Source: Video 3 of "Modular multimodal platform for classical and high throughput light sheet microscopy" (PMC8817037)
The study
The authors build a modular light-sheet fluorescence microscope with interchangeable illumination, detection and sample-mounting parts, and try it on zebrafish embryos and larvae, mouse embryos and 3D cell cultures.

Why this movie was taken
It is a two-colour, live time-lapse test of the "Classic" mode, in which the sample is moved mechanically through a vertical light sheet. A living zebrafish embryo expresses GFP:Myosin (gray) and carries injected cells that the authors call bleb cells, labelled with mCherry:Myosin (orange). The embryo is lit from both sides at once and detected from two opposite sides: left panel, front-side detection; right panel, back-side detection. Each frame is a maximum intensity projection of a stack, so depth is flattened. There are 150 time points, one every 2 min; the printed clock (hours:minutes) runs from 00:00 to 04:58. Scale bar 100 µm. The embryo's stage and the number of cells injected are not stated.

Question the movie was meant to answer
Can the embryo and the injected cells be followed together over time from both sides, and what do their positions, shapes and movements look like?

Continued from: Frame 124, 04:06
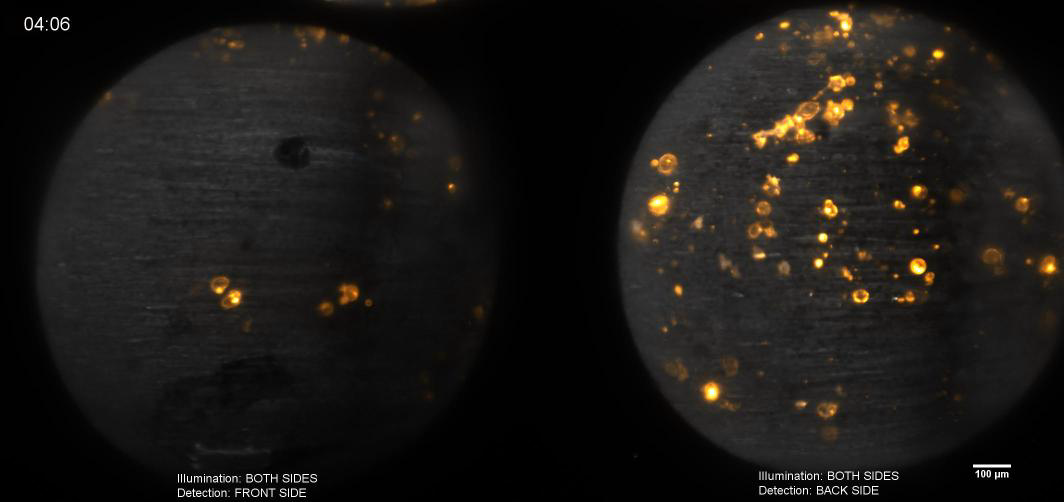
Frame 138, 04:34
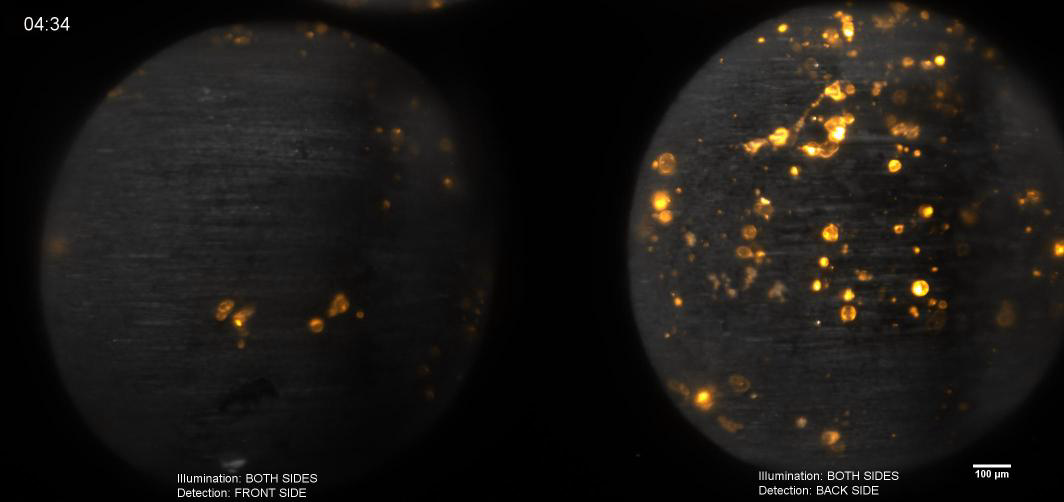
The host's leading edge is drawing together near the vegetal pole, and two other gaps in its tissue are sealing. In the front view the bright GFP:Myosin-rich edge shortens from roughly 160 to 55 µm, as expected late in epiboly if an actomyosin ring is constricting. The dark window behind it, continuous with the gap between that edge and the deeper tissue edge, narrows from about 375 to 145 µm. It is probably the last area still lacking deep cells rather than naked yolk, so deep cells are closing in from its sides. The two groups of injected cells move 35–55 µm yolkward and about 45 µm closer together, so converging tissue probably carries them.

The upper dark disc, about 85 µm wide at 04:06, shrinks steadily until almost gone at 04:34. It is therefore probably a tissue hole. Purse-string contraction or cells crowding inward could close it; no myosin ring is resolved.

Most central back-view cells share a 55–65 µm yolkward drift. One lower cell moves about 75 µm by 04:24, then reverses by some 35 µm, changing from round to lobed, which suggests bleb-driven movement. A bright flank cell shows a dimmer lobe from about 04:26 but hardly travels. The slanted chain opens into a loop spanned by a beaded strand, perhaps a tether or fragments. Paler round cells turn ragged, through protrusion or breakup.

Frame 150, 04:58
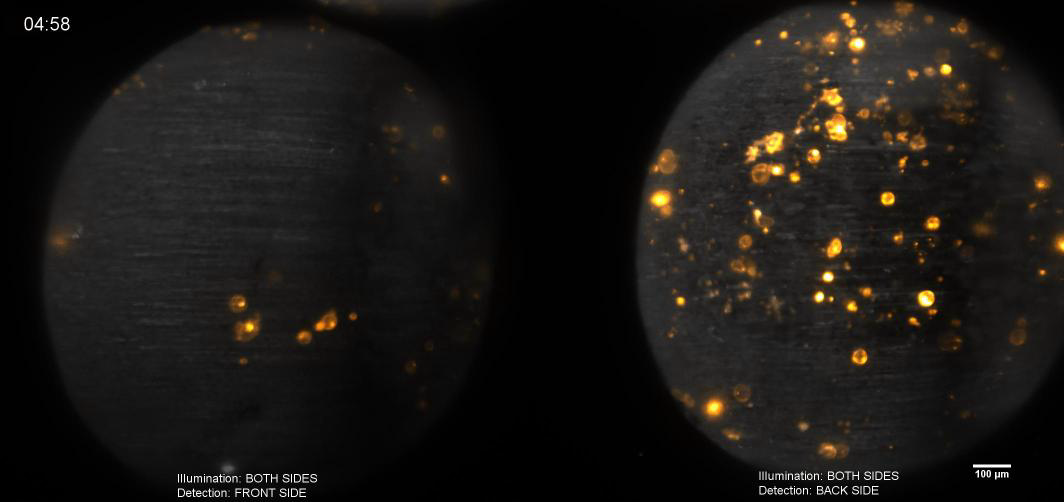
The host is probably finishing epiboly. In the front view the GFP:Myosin-rich edge persists at the limit of the visible face as a bright spot that shortens from about 55 to 35 µm, while the dark window behind it fades to a faint shadow by 04:42. Surface layer and deep cells therefore both seem close to sealing, although the far side of the ring lies out of view. The two front-view groups of injected cells move another 30–40 µm yolkward and about 50 µm closer together, so convergence probably still carries them.

In the back view, the loop's lower limb breaks away. It stretches into an elongated group by 04:46, then a dim, round, rimmed body leads a bright companion about 100 µm sideways, passing a bright cell that barely moves. A dim balloon in front with a myosin-rich rear resembles a stable-bleb cell, so these two bodies may be one polarised cell. The contrast with the stationary cell favours crawling over shared flow, though they may lie at different depths.

A lower cell moves about 120 µm yolkward while staying nearly round, against roughly 30 µm for a bright neighbour, so visible elongation is not required for travel. The central cell changes lobes repeatedly but only drifts, as blebbing without traction would. The movie supports intermittent, uncoordinated motility; bleb-driven crawling remains inferred.

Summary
The host embryo spreads its tissue over the yolk by epiboly while injected cells reshape their myosin-bearing cortex within it. Until about 01:06, turning of the whole embryo dominates, tilting first one way and then, from about 00:20, the other. From about 01:22, the GFP:Myosin-rich margin advances steadily. A second tissue edge, probably of deeper cells, first lags and then nearly keeps pace by 03:00. From 02:02 the margin also narrows its opening, and by 04:58 its visible edge has shortened to a small bright spot, while the dark window between the two edges has almost filled. This fits closure helped by an actomyosin ring, known from other zebrafish work (PMC12912265), though the ring's far side is out of view.

The injected cells begin in loose groups and end widely scattered. Tissue flow probably carries most of them, but some travel about 75–130 µm in intermittent bursts (02:08–02:16, after 03:32, after 04:46), in differing directions. In several bursts a dim lobe leads and a myosin-bright part trails. Many other cells extend and lose lobes without travelling, as blebbing without traction would. Bleb-driven crawling remains an inference.

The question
The movie answers it partly. Embryo and injected cells can be followed together for 04:58: the back view follows most injected cells, although the embryo drifts sideways until its far flank is cropped after about 02:00, and the front view shows the margin best (01:06, 02:22, 03:46). Together, the opposed views exposed the early roll. Positions change from grouped at 00:00 to scattered at 04:58. Shapes include round, lobed, elongated and dumbbell-like cells with mCherry:Myosin rims. Movements combine rotation, tissue drag and independent bursts. Projection hides depth, so contacts, divisions and some relative movements are uncertain, and touching cells can mimic blebs. Two-minute sampling may miss fast blebs. Distances follow the printed bar, which makes the embryo about 1.2 mm wide instead of the usual 0.7 mm (PMC13139408), so true values are probably little more than half.

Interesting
First, a dark disc becomes distinct in the front view by about 01:24, widens and rounds until about 03:56, then closes by 04:34. It could be a tissue gap that opens under tension and seals. Smaller dark patches beside back-view cells (from 00:26, and around 02:50–03:30) may be similar. My confidence is moderate, because a thin region or shadow could look alike. Unprojected stacks with a membrane marker, then laser cuts at its edge, would test this.

Second, polarity may predict travel better than shape. Cells that burst with a dim front and myosin-bright rear resemble stable-bleb cells, and the 02:08–02:16 burst, about 12 µm/min by the bar or 7 µm/min after rescaling, is near the 8.5 µm/min reported in zebrafish embryos (PMC4328143). Yet a nearly round cell also moves about 120 µm after 04:34, while lobed or necked cells stay put. My confidence is low to moderate. Three-dimensional tracking relative to host nuclei, with faster cortical imaging and myosin inhibition in the injected cells, would test it.

Third, the gap between the margin and the inner tissue edge widens from roughly 70 µm at 01:06 to 265 µm by 03:00, then holds before closing. In other control embryos the two layers advance together (PMC3008747), so surface layer and deeper cells may be weakly coupled here. My confidence is moderate, since residual roll affects measured speeds. Layer-specific markers and local disruption of yolk-syncytial myosin would test this.

